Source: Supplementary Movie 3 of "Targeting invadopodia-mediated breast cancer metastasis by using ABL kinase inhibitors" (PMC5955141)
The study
The authors treat MDA-MB-231 human breast adenocarcinoma cells with inhibitors of the ABL family tyrosine kinases (Abl and Arg) and test cell motility, matrix degradation and invasion in culture, and tumours in mice.

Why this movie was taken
It is a representative 3D scratch wound assay. Cells are plated on Matrigel, the layer is wounded, a top layer of Matrigel (2 mg/ml) is added, then inhibitor (10 µM; here probably nilotinib) in medium with 10% serum. Phase images, IncuCyte Zoom, no fluorescent marker. Single panel: a horizontal cell-free gap between two cell layers. One frame per hour, 0 to 12 h (printed clock). Scale bar 300 µm; the printed field is about 1.43 x 1.97 mm.

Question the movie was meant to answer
How do the cells at the wound edges behave over 12 h under this treatment, and how does the gap change, if at all?

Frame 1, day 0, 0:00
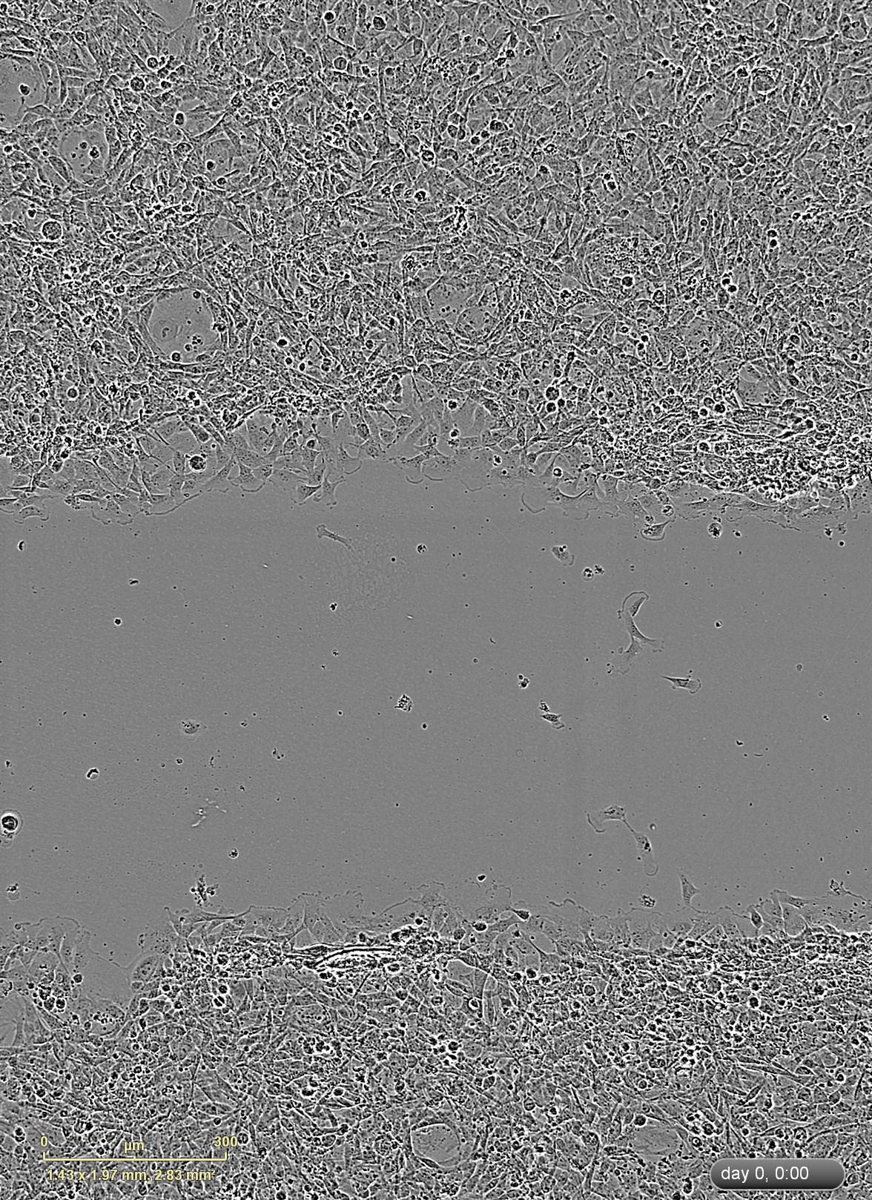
MDA-MB-231 cells are mesenchymal-like breast carcinoma cells with little E-cadherin, so they usually invade as loosely connected individuals rather than as a sealed sheet. Here they sit between a Matrigel base and a Matrigel overlay. To enter the wound, a cell must extend actin-driven protrusions, grip laminin and collagen IV through integrins, contract its rear, and squeeze through or proteolyse the gel. Abl and Arg relay integrin and growth-factor signals to the actin machinery; in these cells, nilotinib or loss of ABL lowered matrix degradation in other work (PMC4372365). The experiment asks whether blocking them, probably with nilotinib, slows this advance; serum supplies the drive to migrate, and division could add cells.

At time zero both layers are dense and multilayered in places, with spindle-shaped and polygonal cells and some rounded ones (dividing, dying or loosely attached; phase cannot tell). A round, clear patch about 100 µm wide in the upper layer is probably one giant flattened cell, since it holds a faint nucleus-like disc with a dark nucleolus-like bar and a cluster of vesicles. The gap is roughly 600–700 µm wide and holds only debris and a few stranded, spread cells. Edge cells have already flattened thin, broad lamellipodia into it, so they probably responded to wounding during gel setting, before imaging began. Bright, compacted ridges just behind parts of both margins are probably cells piled up by the scratch.

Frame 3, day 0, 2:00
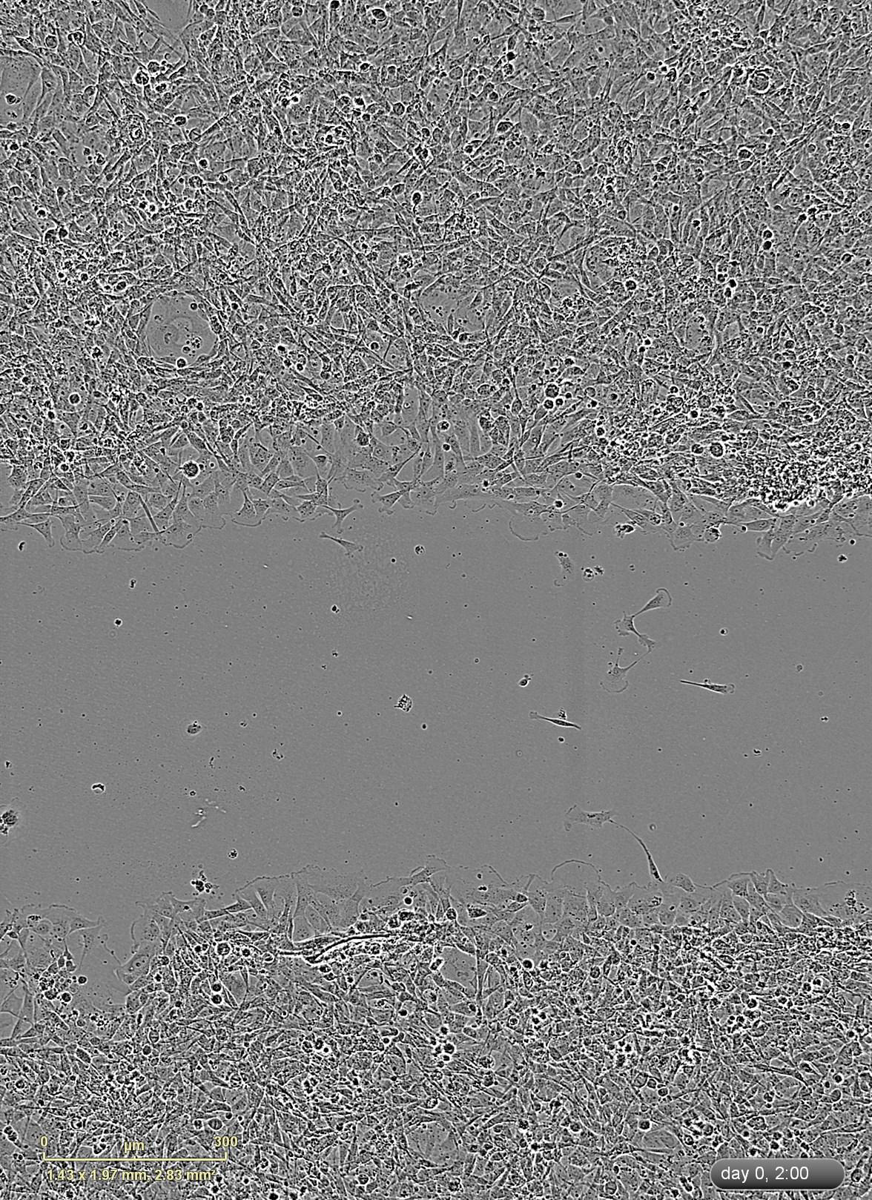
Both wound margins are advancing, so whatever inhibitor is present has not abolished protrusion or crawling. Over two hours the upper front moves in by about 45 µm on average and the lower by about 33 µm, near 19 µm/h per front, narrowing the gap to about 550–600 µm in most places; the lower-left recess lags. Cell bodies follow the lamellipodia, so this is migration and not just edge spreading. Flat cells form a widening belt beyond the compacted ridges, which move much less, so motile cells are probably crawling out from around or beneath them. Neighbours stay in a ragged, touching front, perhaps because crowding behind leaves the wound as the main open space.

Stranded cells mostly remodel without a shared direction: two stretch into thin spindles, one of the lower pair extends to meet the lower front, and a cell separates from the bent group. No rounding precedes that, but hourly sampling cannot exclude division. Phase cannot show whether the gel is being degraded. In the presumed DMSO movie of this set the fronts start at much the same pace, about 20 µm/h, so no early slowing is evident.

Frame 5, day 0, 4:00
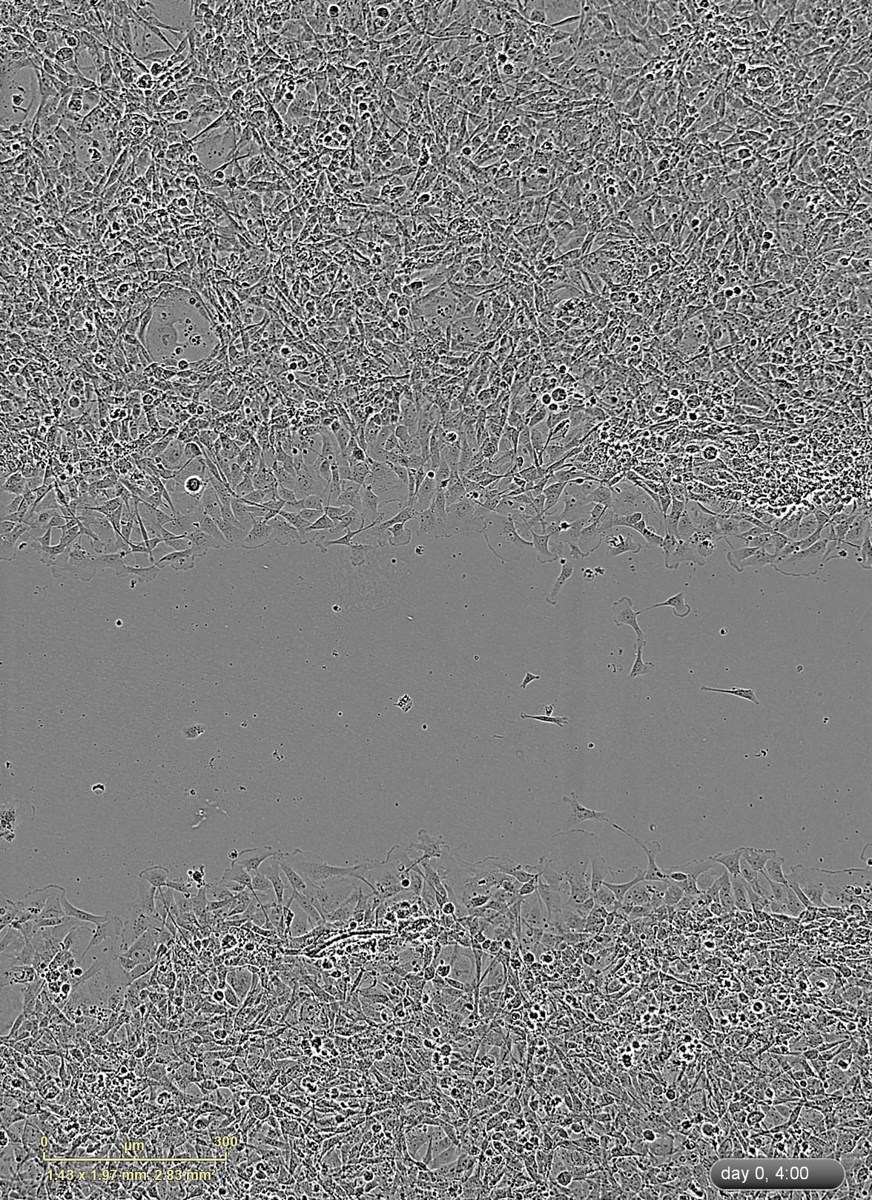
Both fronts keep crawling inward. The upper front gains about 40 µm on average and the lower a little under 30 µm, leaving most of the gap about 480–530 µm wide. Closure is about 17 µm/h per front, close to its earlier pace and perhaps slightly slower, though ragged edges make that difference uncertain. Cell bodies again follow broad lamellipodia, and the flat belt in front of the compacted ridges widens, so cells probably keep leaving the crowded zone. Cells have begun stretching across the lower-left recess, so its lag was not a permanent block.

The fronts are also absorbing isolated cells: the spindle just below the upper margin now joins it, and the tethered lower spindle has merged with its front while keeping a thin process to a neighbour. In the bent group, one cell crawls away trailing a thin link while the separated cell regains contact, so adhesions here seem readily remade. A compact body in the gap spreads angular protrusions, showing that it is a living cell. Contractility and adhesion turnover evidently persist under the inhibitor.

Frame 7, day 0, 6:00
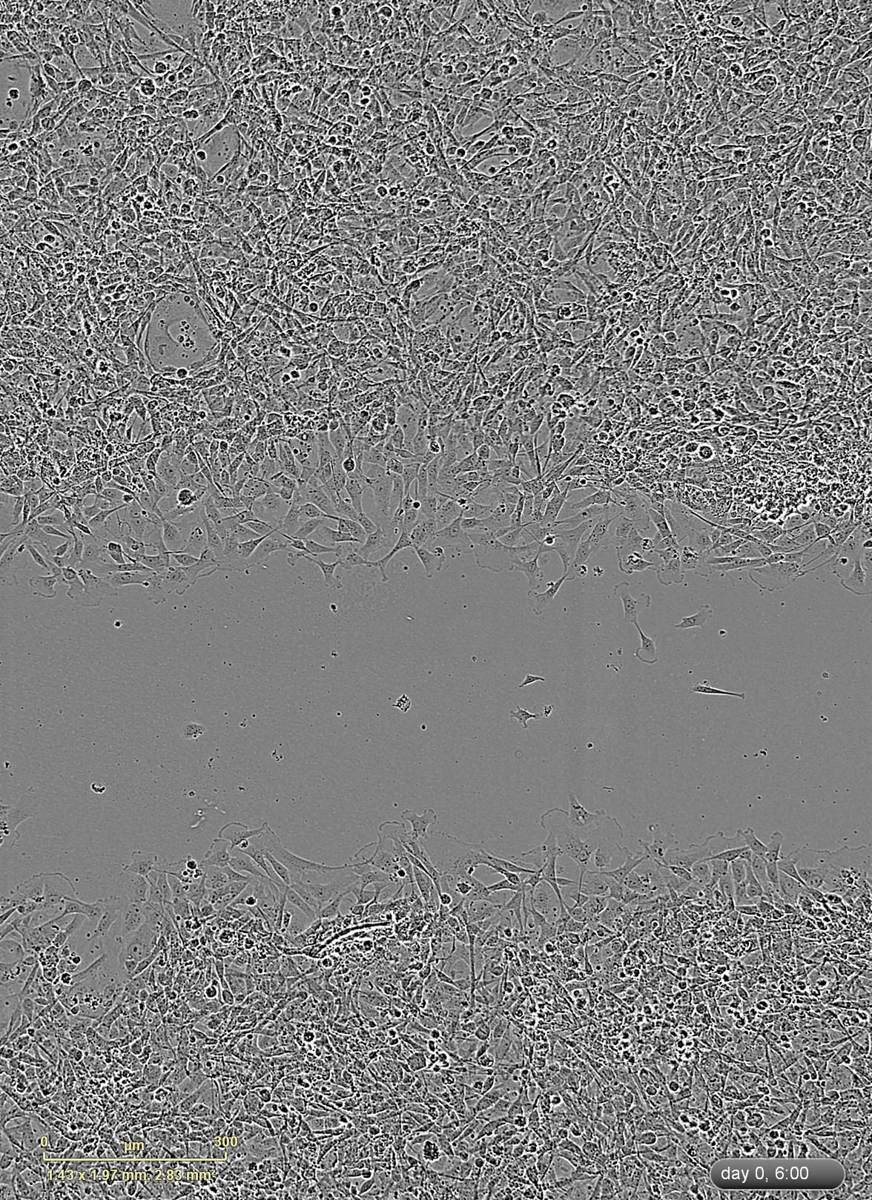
Both fronts keep crawling at a nearly steady pace, so the cells still cycle through protrusion, adhesion and rear retraction under the inhibitor. Each margin gains roughly 30 µm, about 15 µm/h, narrowing most of the gap to about 420–480 µm. The flat belt deepens as cell bodies follow, especially along the central upper margin, where many cells elongate toward the wound. Near the upper ridge, some instead stretch along the margin, perhaps guided by neighbours or aligned matrix.

The lower front has caught up with its leading cell, now part of a broad lamella. In the bent group, the thin link has broken and one cell is free, while the remaining pair nearly meets the upper front. One stranded spindle shortens and becomes multipolar, probably trying new directions without neighbours to bias it.

Far behind the wound, the upper layer begins to part: clear slits appear between cells stretched taut side by side, probably because neighbours pull on them harder than their contacts can resist. The large flat cell in the same layer keeps its outline, with elongated neighbours curving around it.

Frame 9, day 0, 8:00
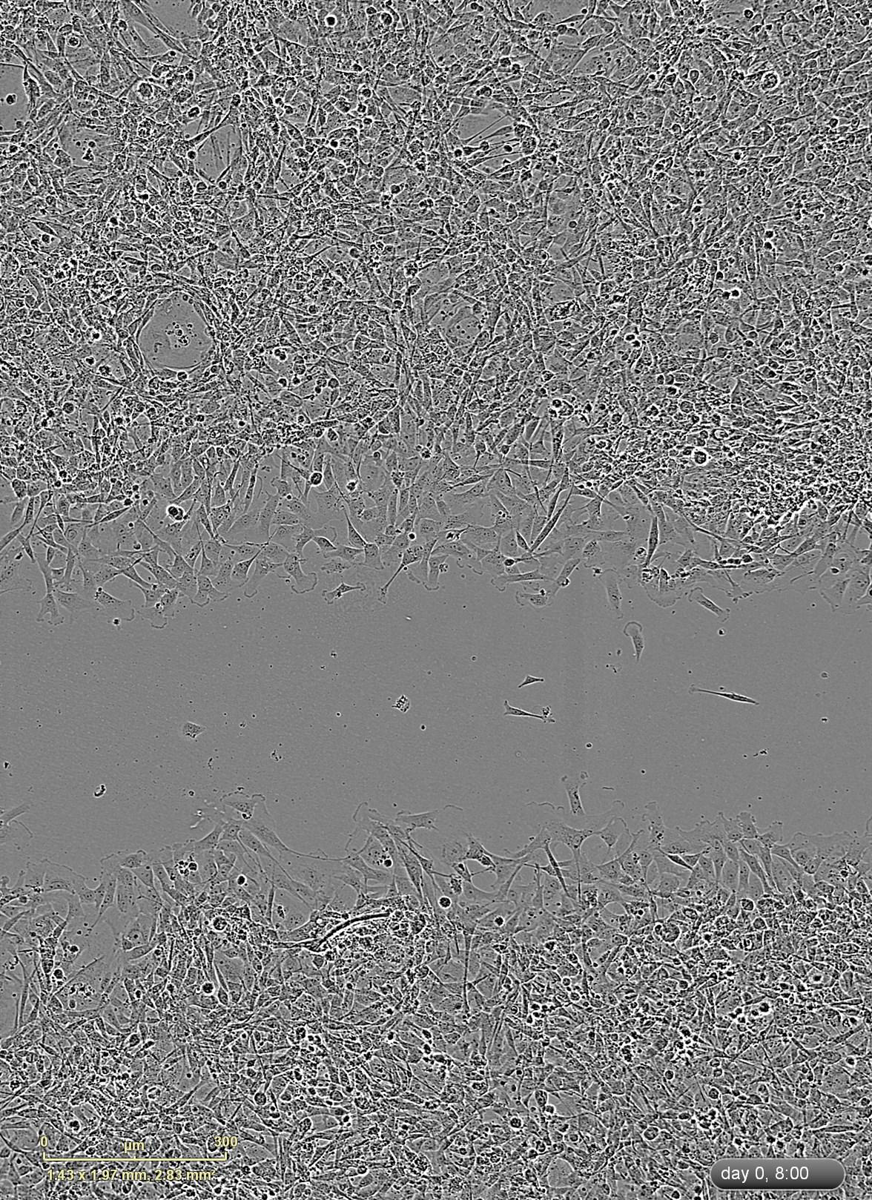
Both fronts keep advancing, each by about 30 µm on average, leaving most of the gap roughly 350–425 µm wide; the region beside the lower-left recess is wider, near 430 µm. The wound is about 40% closed. The pace this interval, about 15 µm/h per front, is below the 19 µm/h of the first two hours, so motility has eased gradually rather than collapsed; the presumed DMSO movie eases similarly, which argues against a slowly accumulating drug effect as the sole cause.

Around the upper compacted ridge, several cells have become thick spindles pointing into the wound, which supports escape from the crowded zone, though phase cannot show whether they came from beneath it. At the lower front, a leading cell narrows and crawls out of its broad lamella, still close to followers.

The remaining bent pair splits: one cell joins the upper front while the other stays free in the gap. Its former partner crawls back to that front, so contact sometimes outweighs open space. The multipolar cell becomes a spindle again and touches its small granular neighbour. Deep in the upper layer the slits widen into a larger opening crossed by thin, taut strands, so tension probably pulls the layer apart there.

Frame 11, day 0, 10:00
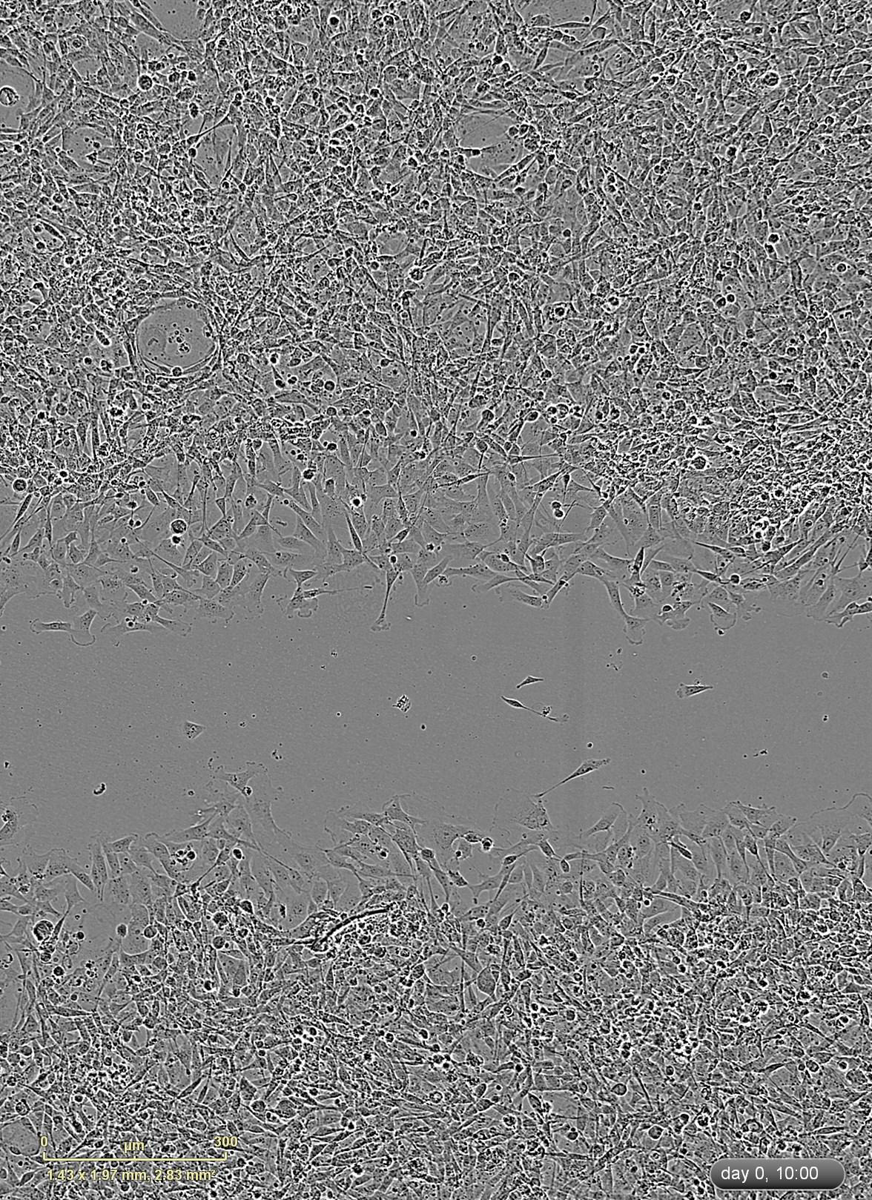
Both fronts keep migrating but more slowly: each gains about 20 µm on average, near 10 µm/h, leaving most of the gap about 320–390 µm wide. Slowing here is larger than the gradual easing before, but it cannot be assigned to the drug, since fronts in the presumed DMSO movie also slow with time, and uneven edges exaggerate differences over two hours. Along the upper ridge, more cells spread flat ahead of the compacted zone, which still feeds the advancing belt.

The lower leader pulls into the gap within the first hour, then mainly swings sideways, trailing a long process back to the front: protrusion has outpaced rear release. The free cell near the upper margin regains contact as an edge neighbour stretches toward it. The longer stranded spindle retracts one end and shifts about 50 µm toward the other, so contractility persists.

Deep in the upper layer the strands across the new opening thin or let go, and its rim rounds up, as expected if the surrounding cells pull on it. Tight rounded doublets appear in both flat belts, suggesting division, though phase cannot exclude dying cells. Any division probably adds little beside migration.

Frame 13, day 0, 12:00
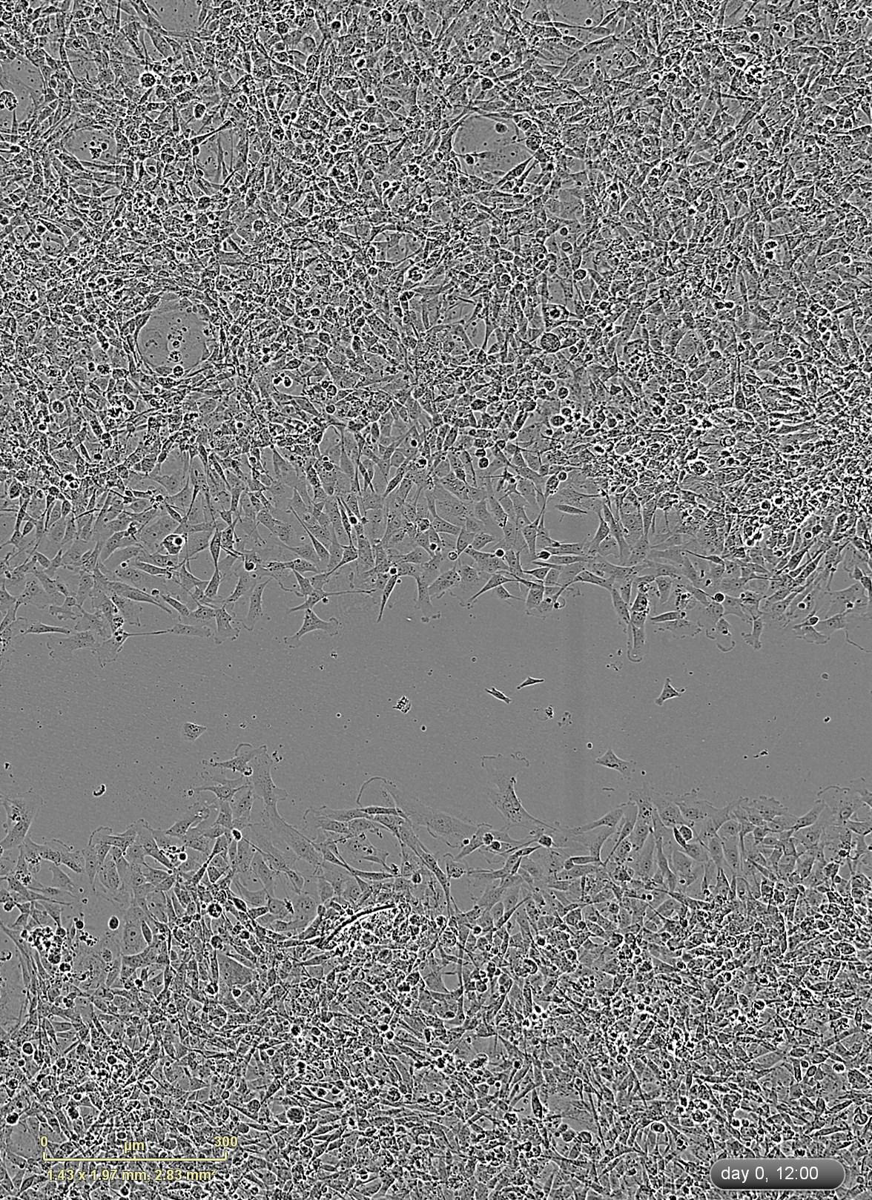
Both fronts are still crawling at 12 hours, but unevenly. Several stretches gain about 20–50 µm, while the centre of the upper front and parts of the lower one barely move. The gap is now mostly 270–360 µm wide, about 54% closed, an average of about 14.5 µm/h per front. Pace fell from about 17 µm/h in the first six hours to about 12 µm/h in the last six. The presumed DMSO movie slows by a similar amount but closes further, about 65%, near 17 µm/h. One field per treatment is suggestive of a modest drug effect at most.

The former lower leader sheds its long tail within the first hour and becomes a compact, then angular, free cell, so rear release was delayed, not blocked. Beside it, an edge cell spreads a broad fan-shaped lamella and takes the lead. The spindle with a granular neighbour pulls away from it and shortens, leaving remnants behind, so its adhesions were strong enough to tear off material or hold it back.

In the upper belt, the rounded doublet appears to separate and one member stretches into a spindle, favouring division over death. The opening deep in the upper layer stays rounded, more than 100 µm across. The wound remains open, with migration still its main route to closure.

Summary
MDA-MB-231 cells closed about half of the wound by crawling, with actin-driven lamellipodia leading and cell bodies following. At 0:00 the gap averaged about 650 µm, and edge cells had already flattened into it. Both fronts advanced about 19 µm/h over the first two hours. The average gap was about 505 µm at 4:00, 440 µm at 6:00, 350 µm at 10:00 and 305 µm at 12:00, about 54% closed. Speed averaged about 14.5 µm/h per front, falling from about 17 µm/h in the first six hours to about 12 µm/h in the last six.

The fronts stayed ragged but mostly connected. A belt of flat cells deepened ahead of the compacted ridges, which probably fed it. Stranded cells stretched, turned, split and rejoined the fronts, so adhesions were readily made and broken. A lower leader trailed a long process at 10:00 and was free and compact by 11:00. Deep in the upper layer a new opening appeared from about 5:00–6:00 and rounded up by 10:00–12:00 as strands across it cleared. Division probably contributed little: one rounded doublet separated and respread. Phase contrast shows neither ABL activity nor matrix degradation.

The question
This movie answers the question partly. Under the presumed inhibitor, edge cells remain motile for 12 h: they protrude, move their bodies, release their rears and exchange neighbours. The gap narrows from both sides but stays open, as frames 0:00, 4:00, 6:00, 10:00 and 12:00 show. Closure slows with time. Measured the same way, the movie presumed from file order to be DMSO also slows, from about 19 to 14 µm/h per front, so slowing alone does not indicate a drug effect. That control closes about 65% at about 17 µm/h; the presumed imatinib and GNF-5 movies close about 40% at about 12 µm/h. The presumed nilotinib movie falls between them. This fits modest slowing, but there is one field per treatment, the starting gaps and cell layers differ, and the drug labels are inferred. In other work nilotinib strongly reduced MDA-MB-231 migration through uncoated filters and halved invasion through Matrigel (PMC4372365). The movie argues firmly only against complete arrest.

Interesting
1. The leading cells spread broad, flat lamellae. They may be gliding along the interface between the gel layers, where little proteolysis is needed, so a drug that blocks degradation might largely spare this movement. Moderate confidence; flatness in phase is indirect. Test: confocal stacks with labelled Matrigel and a quenched matrix substrate, with and without an MMP inhibitor.

2. A round, clear patch about 100 µm wide in the upper layer persists for 12 h and is probably a giant flattened cell, with a nucleus-like disc, a dark nucleolus-like bar and a vesicle cluster; polyploid giant cells have been isolated from MDA-MB-231 cultures (PMC4690326). The opening farther back is different: it forms during the movie between taut strands, as if contractile tension parts the layer. The shapes are clear, identity and cause are not. Test: DNA and membrane labels for the patch; laser cuts or myosin inhibition at the opening.

3. Compact bodies in the gap barely move while nearby spindles migrate and reorient. One becomes angular with time and another spreads by 4:00 and then stays put, so both are probably living cells held by local matrix or weakly polarised; a third, granular one keeps its shape and may be dead or debris. The difference is clear, but these are few. Test: viability dye, integrin staining and tracking of many isolated cells, with and without drug.

